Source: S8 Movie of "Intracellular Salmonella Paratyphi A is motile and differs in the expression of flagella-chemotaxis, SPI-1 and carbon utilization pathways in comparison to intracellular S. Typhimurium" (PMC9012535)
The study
The authors compare two serovars of Salmonella enterica, Paratyphi A (SPA, a cause of enteric fever) and Typhimurium (a cause of gastroenteritis), during infection of cultured human cells, looking at bacterial gene expression, location in the host cell and behaviour in live imaging.

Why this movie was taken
Most of the imaging was done in epithelial cells; this movie looks at wild-type SPA in another host cell type, the human monocyte line U937, differentiated into macrophage-like cells with PMA. SPA constitutively express mCherry (red). Before infection the host cells were pulse-chased with Dextran-Alexa647 (blue), which labels endosomal compartments. No marker for the host plasma membrane, cytosol or nucleus is described. Single panel, live imaging on a spinning disc microscope, 3 to 5 h after infection (MOI 30). The clock at upper left reads sec.ms and runs from 0.00 to 30.36, over 93 frames (about 0.33 s apart). Scale bar 10 µm.

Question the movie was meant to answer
Do individual SPA stay in place or change position over about 30 s, and how are they located relative to the dextran-labelled compartments?

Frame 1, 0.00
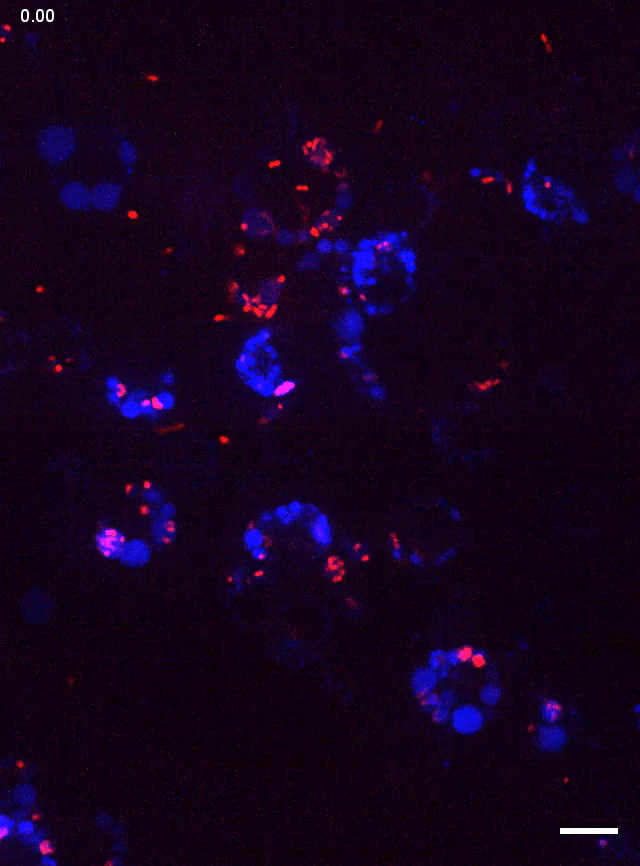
PMA-differentiated U937 cells are macrophage-like phagocytes that engulf bacteria into phagosomes, which normally mature by fusing with endosomes and lysosomes. Dextran taken up by endocytosis and chased before infection marks mostly late endosomal and lysosomal compartments, so dextran around a bacterium would suggest that its vacuole has exchanged content with them. In other work, Salmonella remodels this vacuole to survive, and some bacteria escape into the cytosol. SPA carries flagella, so the test is whether mCherry-labelled bacteria swim, drift with host vesicles or stay put over 30 s.

At 3 to 5 h after infection, the host cells hold dextran in anything from small vesicles to swollen ones several micrometres wide, often ringed around a dark centre that is probably the nucleus. The SPA are in mixed situations. Some overlap dextran or crowd into rounded clusters, as if several shared a vacuole, while other single rods lie away from any labelled compartment. Without a membrane or cytosol marker, those rods could be cytosolic, in dextran-poor vacuoles or outside cells, and overlap alone does not prove enclosure. A few rods look faint and drawn out, which could mean movement during exposure or a position out of focus; one frame cannot show motility.

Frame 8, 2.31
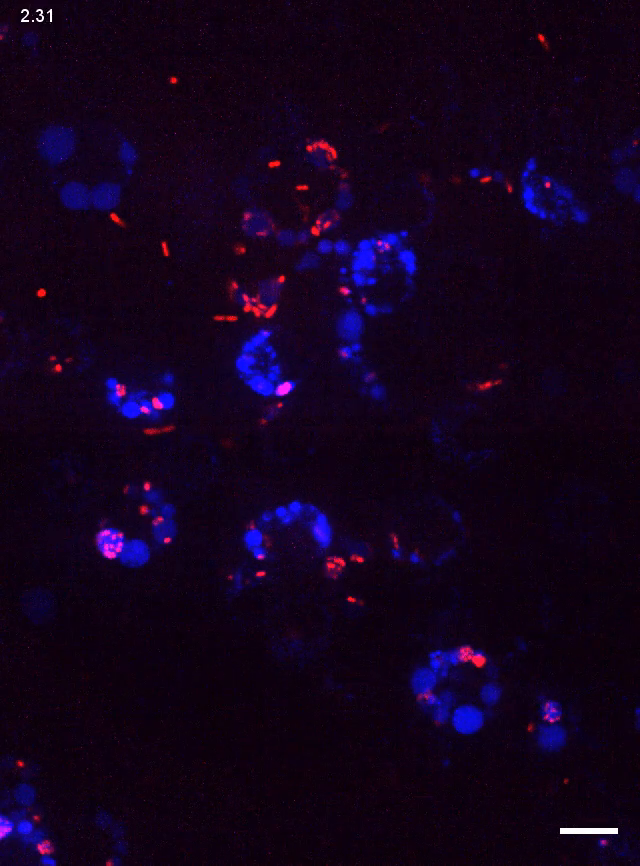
SPA differ in how freely they move, and the most vigorous motion is inside confined compartments. In the rounded cluster at the top of the heavily infected cell, the faint dextran-filled vacuole of the same cell and the group beside the arc-shaped dextran cell, bacteria take up a new arrangement in every 0.33 s step while the compartment stays in place. The strongly dextran-filled vacuoles at mid-left and lower right reshuffle just as fast, so having received endosomal content does not stop movement. Isolated rods shift only about 0.6 µm per step and stay recognisable from frame to frame. The vacuolar bacteria therefore move faster than Brownian jostling explains, and flagella are probably turning in roomy, fluid-filled vacuoles.

Two single rods in the upper infected cell and the packed group below it hardly move, as if held by tight vacuoles or attached. Isolated rods away from dextran pivot and drift, one by nearly 4 µm, in differing directions, and one drops out of focus. This is far slower than free swimming and fits passive tumbling in fluid, perhaps outside cells. Two blurred rods sharpened into end-to-end pairs, probably dividing cells, so their earlier blur was mainly focus. The dextran compartments barely shift, so vesicle transport cannot explain the shuffling.

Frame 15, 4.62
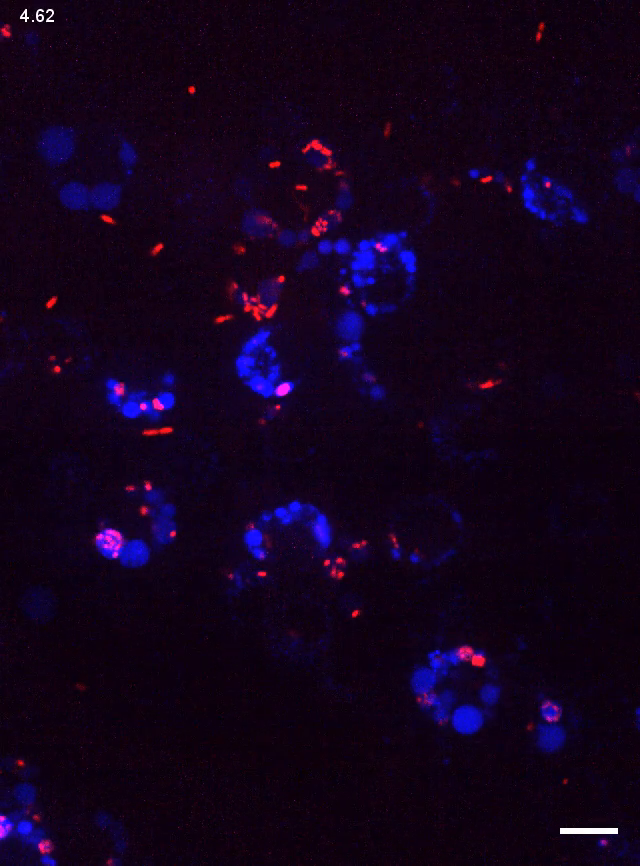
The bacteria keep shuffling inside vacuoles with little or much dextran. In the crowded dextran-rich vacuole of the cell at mid-left and the small one at lower right, SPA regroup, ending in a ring-like arrangement, while the compartments hold their places. The upper cluster and its neighbouring vacuole also keep rearranging, and the group beside the arc-shaped dextran cell is caught both compact and loosely ringed. In the crowded vacuoles consecutive frames are almost as different as frames seconds apart, so each ring or clump is a snapshot of mixing faster than 0.33 s rather than a step in a slow change. This sustained, independent reshuffling favours active flagella, though fluid stirring is not excluded.

Two rods within the upper infected cell stay fixed throughout, so the movement elsewhere is not stage drift. Isolated rods mostly rotate gradually, and one tips from end-on to side-on. The fastest drifts about 3.5 µm in 2.3 s, far below typical *Salmonella* swimming speeds. The pair beside the packed group rocks about its own centre, both ends moving similarly, as a free rod would.

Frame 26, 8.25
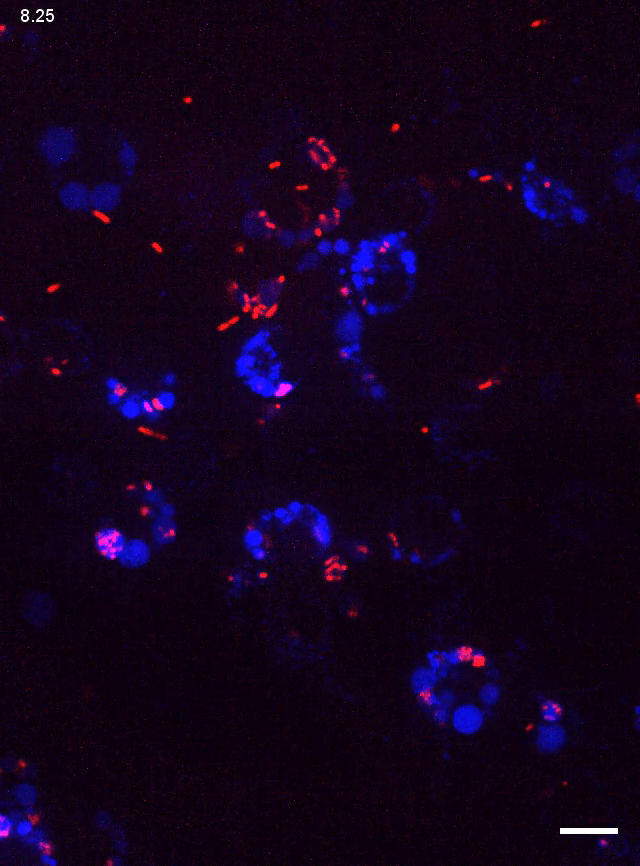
The contrast between the two SPA populations sharpens. Isolated rods now give a built-in estimate of passive motion: the one below the faint dextran cell turns one way, then back, almost on the spot, and the long pair under the crescent-shaped dextran cell rocks both ways. Such reversing turns suit rotational Brownian motion. These rods are probably non-swimming, perhaps extracellular bacteria damaged by antibiotic, if one was used.

SPA inside the roomy vacuoles change arrangement more quickly than that, although crowding should slow them, which strengthens the case for turning flagella. The upper cluster goes from arc to chain to elongated ring, and the group beside the arc-shaped dextran cell opens into a ring, then compacts. In the strongly dextran-filled vacuoles, SPA also keep regrouping while the compartments stay put.

The packed group still holds its shape. Its neighbouring pair swings steeply, then partly back, while its centre hardly moves, which again fits Brownian turning.

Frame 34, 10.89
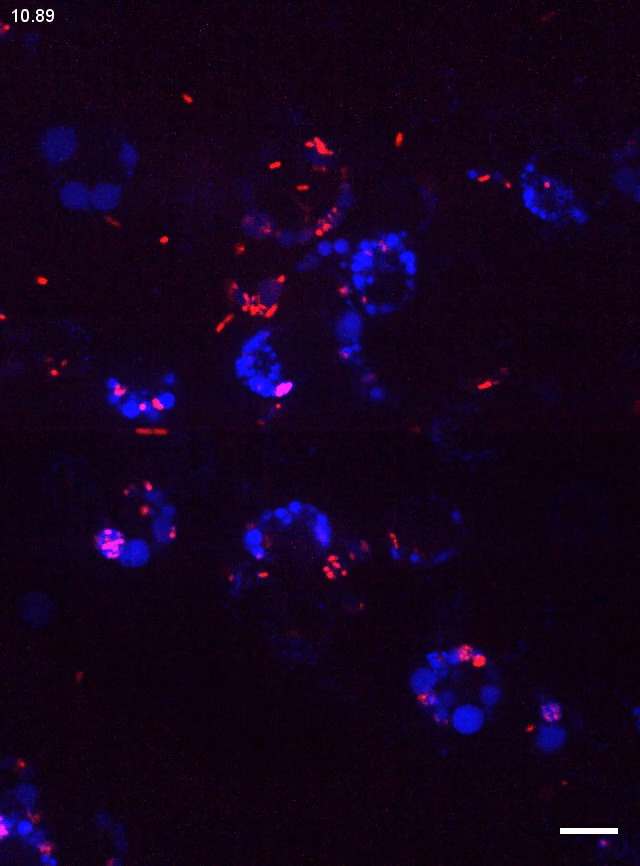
The moving SPA appear to roam the whole depth of their vacuoles. In the faint dextran-filled vacuole of the upper infected cell, bright rods blur, reappear elsewhere and end mostly dim at its edge, probably moving in and out of the focal plane. In the cluster above, bacteria pass from ring to arch and then bunch at one side, exposing weak dextran in the space they vacated. This suggests that cluster too occupies a fluid-filled vacuole with a little endosomal content.

Dextran content alone does not predict movement. SPA in the large dextran-rich vacuole at mid-left keep regrouping, while the bright dextran-overlapping bacterial mass at the edge of the ring-shaped dextran cell below the packed group stays put, probably in a tight vacuole. In the crescent-shaped dextran cell one SPA swivels beside a motionless neighbour, so freedom differs even within one cell. Available space, flagella or viability may make the difference.

Isolated rods drift about 2 µm in different directions over 2.6 s, close to what diffusion would give a rod this size. The packed group and the two fixed rods hold position.

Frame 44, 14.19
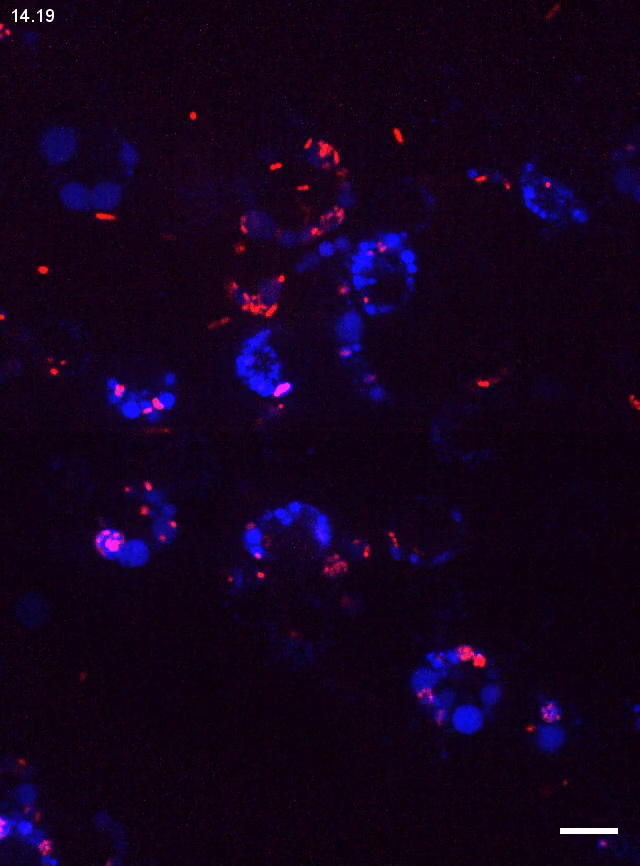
SPA keep circulating inside the roomy vacuoles, often along the wall. In the faint dextran-filled vacuole of the upper infected cell, rods appear at different places on the rim, at one point on opposite sides, while the dextran stays put. Their usual track lies roughly 0.5 µm inside the dextran edge, so they are in the lumen, close under the membrane, rather than pressed on its outer face. In other work, self-propelled particles, including swimming bacteria, are drawn to solid walls (PMC7214458), so flagella-driven SPA are probably following the membrane. The upper cluster curls, bunches, then spreads as separate rods around weak dextran. On the same cell's right flank, SPA reshuffle within a fixed oval outline holding some dextran, marking a third such vacuole, with one bright rod still at its end.

The group beside the arc-shaped cell goes from spaced rods to a dimmer, compact patch. The dextran-rich vacuole at mid-left also keeps regrouping.

By contrast, the two fixed rods and the packed group hold position. Its neighbouring pair turns back toward shallow and dims markedly as it leaves focus. Isolated rods turn slowly or fade as they sink or rise out of focus, still without directed swimming.

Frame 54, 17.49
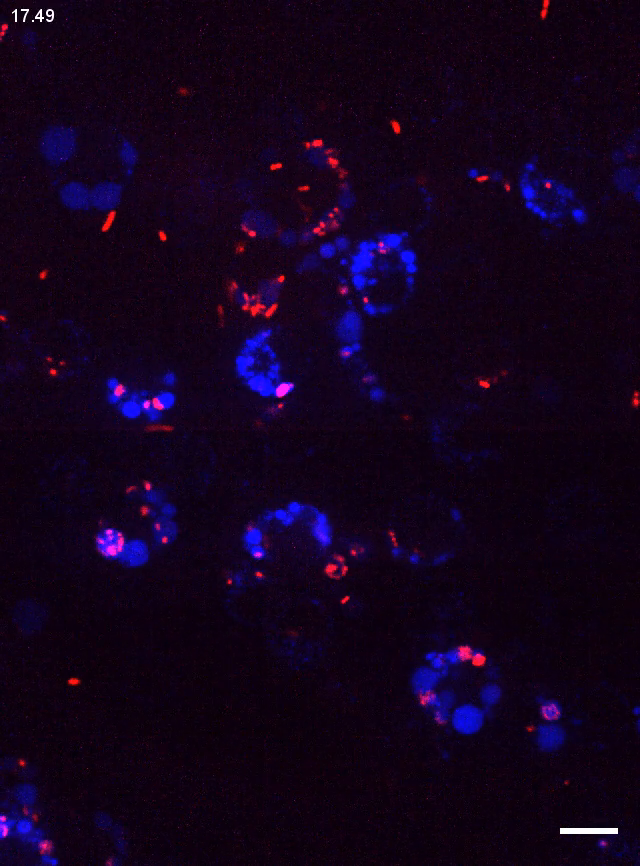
SPA in the roomy vacuoles keep moving, and rings form again in vacuoles with very different dextran content. The group beside the arc-shaped cell turns from a dim patch into a sharp, hollow ring, and SPA in the small dextran vacuole at lower right also ring a bacterium-poor centre. This fits bacteria repeatedly gathering at the vacuole wall, seen in cross-section, though out-of-focus bacteria could exaggerate the gap. In the dextran-rich vacuole at mid-left, a bright clump breaks into separate rods with dextran visible between them, which favours bacteria mixed into its contents. The upper cluster rearranges repeatedly, then stretches along the cell edge.

Outside these compartments, the long rod below the faint dextran cell turns roughly 70° one way over 3.3 s, slow enough for rotational diffusion. Other isolated rods drift or tip through focus without directed swimming. The pair beside the still-unchanged packed group fades almost out of focus, then reappears near vertical, so it is moving in depth as well as turning. The two fixed rods have not moved.

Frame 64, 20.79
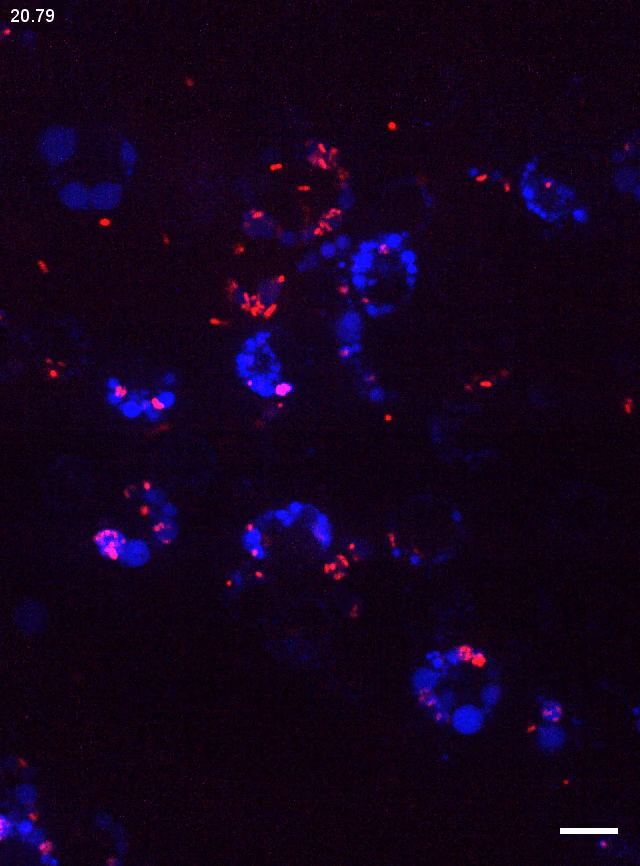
SPA keep rearranging inside vacuoles that stay in place, with no sign of slowing after 20 s, so whatever drives the movement is sustained. In the upper infected cell, the cluster bunches, spreads, then ends as separate rods fanned across weak dextran. In the faint dextran-filled vacuole below it, rods move from the lower rim to the left, to both sides, and finally to the upper rim. Rings also prove temporary: the group beside the arc-shaped cell breaks from a hollow ring into spaced rods, and the small lower-right vacuole loses its ring. The bacteria therefore visit the wall rather than being fixed there.

Isolated rods still look passive. The one below the faint dextran cell turns shallow, swings back and then tips nearly end-on, while others leave focus. A probable single bacterium drifts only about 3 µm in 3.3 s. The pair beside the unchanged packed group swings from near vertical to nearly flat while its centre also drifts, as slow diffusion allows. The two fixed rods remain in place.

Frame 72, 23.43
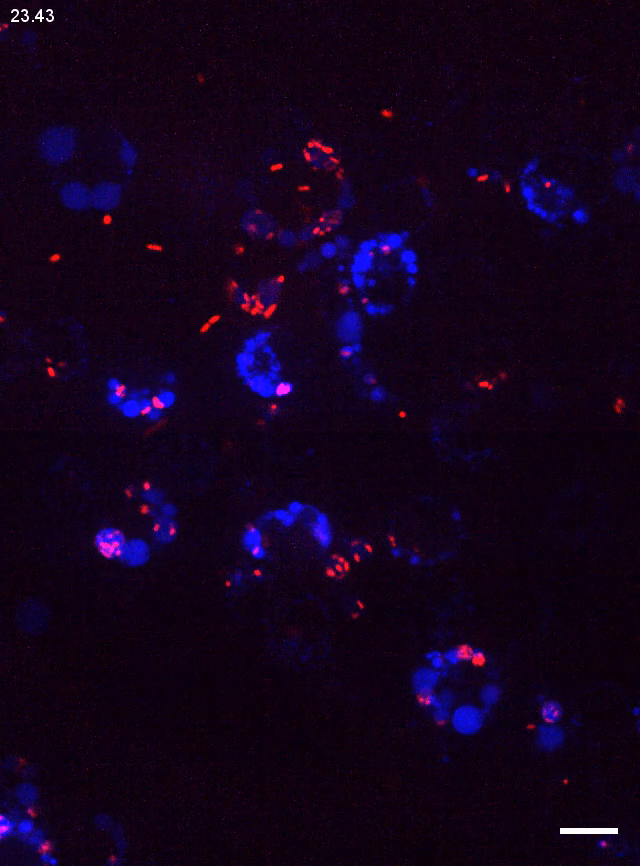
SPA in the roomy vacuoles keep alternating between wall-hugging and dispersed arrangements, too fast for a 0.33 s frame interval to show any rhythm. In the upper cluster the rods bunch, surround weak dextran, crowd to one side and finally arch over the dextran. The group beside the arc-shaped cell is caught compact, open, compact and finally as a sharp ring, so wall-gathering recurs at the same site. In the faint dextran-filled vacuole, rods swap sides and end mostly dim at its edge, while the dextran holds still.

Isolated rods move about 2–2.5 µm in 2.6 s in differing directions, again near what diffusion allows. One faint rod brightens and turns side-on as it enters focus, showing that passive tumbling also changes depth. The pair beside the unchanged packed group resolves into two end-to-end rods as it tilts more steeply, probably a dividing or just-divided bacterium. Both its ends drift by about 2.5 µm, so it is not tethered. The two fixed rods stay put.

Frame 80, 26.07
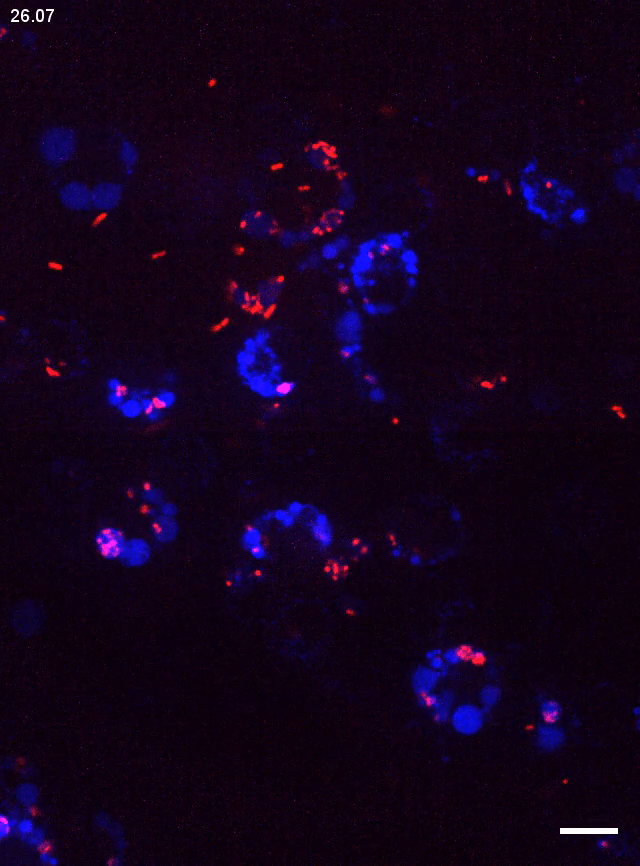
SPA inside the roomy vacuoles keep reshuffling, still with no sign of slowing. The upper cluster bunches, separates into rods, arches again around weak dextran and then bunches on one side. Rods in the faint dextran-filled vacuole below go from dim to sharp at its edges. The group on that cell's right flank spreads into a ring, as expected of a third such vacuole. The group beside the arc-shaped cell does the reverse, passing from ring to compact to spaced rods, while SPA in the small lower-right vacuole gather on one side.

The pair beside the unchanged packed group flattens in about a second, then tilts back. Both its ends also shift by nearly 2 µm, as slow Brownian motion near the cell would produce. Other isolated rods tip side-on or pass through focus, drifting about 1–2 µm. The two fixed rods stay put.

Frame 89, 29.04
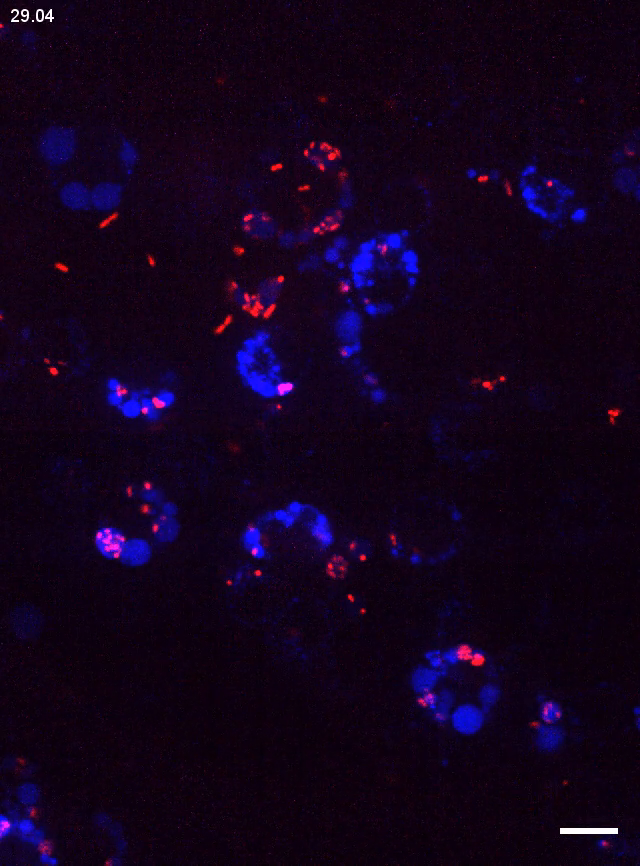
SPA keep mixing inside the roomy vacuoles almost to the end of the recording, so their movement has been sustained for about 29 s. In the upper infected cell, the cluster is seen open around weak dextran, bunched at one side and open again, changing within one or two frames. Rods in the faint dextran-filled vacuole below dim and reappear in new places, ending sharp around its rim. The group beside the arc-shaped cell closes from spaced rods into a round, hollow ring, and SPA in the mid-left dextran-rich vacuole separate within its contents. In a small, weakly dextran-filled vacuole just below that group, holding only one or two visible SPA, a bacterium appears in turn at the bottom, along one side and at the top, always near the wall. If it is the same cell, it covers nearly half the circumference in 3 s, more than rods outside usually drift. These compartments hold position, so bacteria, probably flagella-driven, move within them rather than being carried by them.

The pair beside the unchanged packed group turns flat, then steepens markedly within about 1.3 s, still consistent with Brownian rotation. Other isolated rods tip through focus or drift about 1–2 µm without directed swimming. The two fixed rods remain still, so behaviour differs by location even within one cell.

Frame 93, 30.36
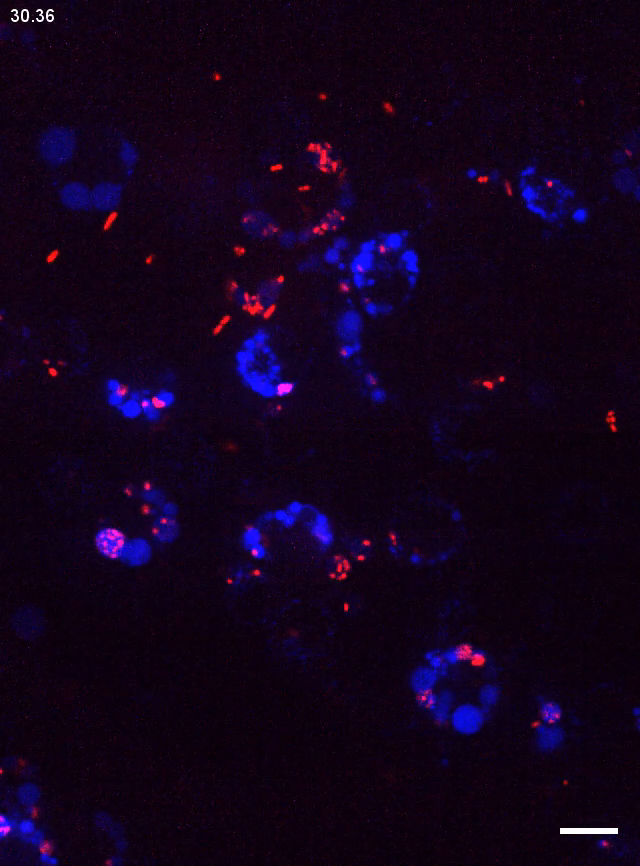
SPA are still circulating in the roomy vacuoles when the recording ends. In the upper infected cell, the rods of the top cluster go from surrounding weak dextran to crowding along one side. In the faint dextran-filled vacuole below, they leave the left rim, dim almost out of focus and reappear at the lower right, while the dextran stays put. The ring beside the arc-shaped cell breaks into spaced rods, and SPA in the mid-left dextran-rich vacuole end speckled through its contents.

Isolated rods again look passive. One at far left drifts about 2.5 µm and reverses its tilt, and the pair beside the packed group steepens, then swings back. The packed group and the two fixed rods hold position.

So over 30 s, some SPA stay in place while others move continually, in compartments with little or much dextran. Flagella are the likeliest driver, but testing that would need a non-flagellated or paralysed mutant.

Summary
Three to five hours after infection, these macrophage-like cells hold SPA in compartments that allow very different freedom of movement. In the upper infected cell, SPA of the top cluster encircle a space at 8.25, spread along the cell edge at 17.49, arch around weak dextran at 23.43 and crowd to one side at 30.36. The group beside the arc-shaped dextran cell repeatedly forms rings and disperses, with a hollow ring at 17.49. SPA in the mid-left and small lower-right dextran-rich vacuoles also regroup. Over 30 s each of these groups fills a fixed, rounded outline, about 4–7 µm wide, and never leaves it. The bacteria therefore move within roomy, fluid-filled vacuoles. Crowded groups scramble almost completely within 0.33 s, whereas isolated rods shift only about 0.6 µm, so turning flagella are the likeliest drive.

Other SPA barely move: two rods within the upper cell and the packed group below it keep their positions throughout, perhaps in tight vacuoles or attached. Isolated rods drift, rotate and leave focus slowly, as expected of passive, possibly extracellular bacteria. Movement shows no sign of slowing over 30 s.

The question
The movie answers most of this. It clearly shows both behaviours: SPA in the upper cluster, beside the arc-shaped cell and in several dextran-filled vacuoles change position (compare 0.00, 8.25, 17.49, 23.43 and 30.36), while the two rods in the upper cell stay put in the same frames. The vigorously moving groups all lie in compartments that hold dextran, strong at mid-left and weak in the upper cluster and beside the arc-shaped cell, so these vacuoles have exchanged content with endosomes. No SPA is seen travelling through the host cytosol. Stationary SPA occur with and without dextran, so dextran content alone does not predict movement. Without membrane or cytosol markers, the stationary and isolated dextran-negative SPA cannot be assigned to vacuole, cytosol or medium, and the cause of movement remains unproven in these cells.

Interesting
SPA in vacuoles repeatedly form hollow rings, clearest at 17.49. Averaged over the movie, bacteria in several vacuoles lie mostly just inside the dextran edge, so the wall preference is real; that they swim along the membrane is only probable. In the same study's HeLa-cell movies, wild-type SPA change place between frames while flagellin-deficient (fliC) SPA hold still, which supports a flagellar drive there. Fast volume imaging with a membrane marker, in wild-type, non-flagellated and paralysed-flagella SPA, would test it in macrophages.

SPA in crowded vacuoles are clearly livelier than isolated rods, none of which swims in a directed way. In other work, *Salmonella* Typhimurium shuts down flagellum production in acid, a condition met in macrophage vacuoles (PMC9728131), so sustained motion here would mean that SPA keep working flagella or that these vacuoles are mild. An antibiotic may also have damaged bacteria outside. The contrast is sure, its explanation a guess. Outside/inside antibody staining, a viability dye, a pH probe and a flagellin reporter would help.

Some cells hold dextran compartments several micrometres wide; the upper-left cell has four with no bacteria visible in this plane. Infection may disturb endosome fusion or fluid balance, or PMA treatment and dextran loading may swell them. The swelling is clear, a link to SPA uncertain. Comparing compartment sizes in volumes of uninfected, infected and killed-SPA-fed cells would test it.

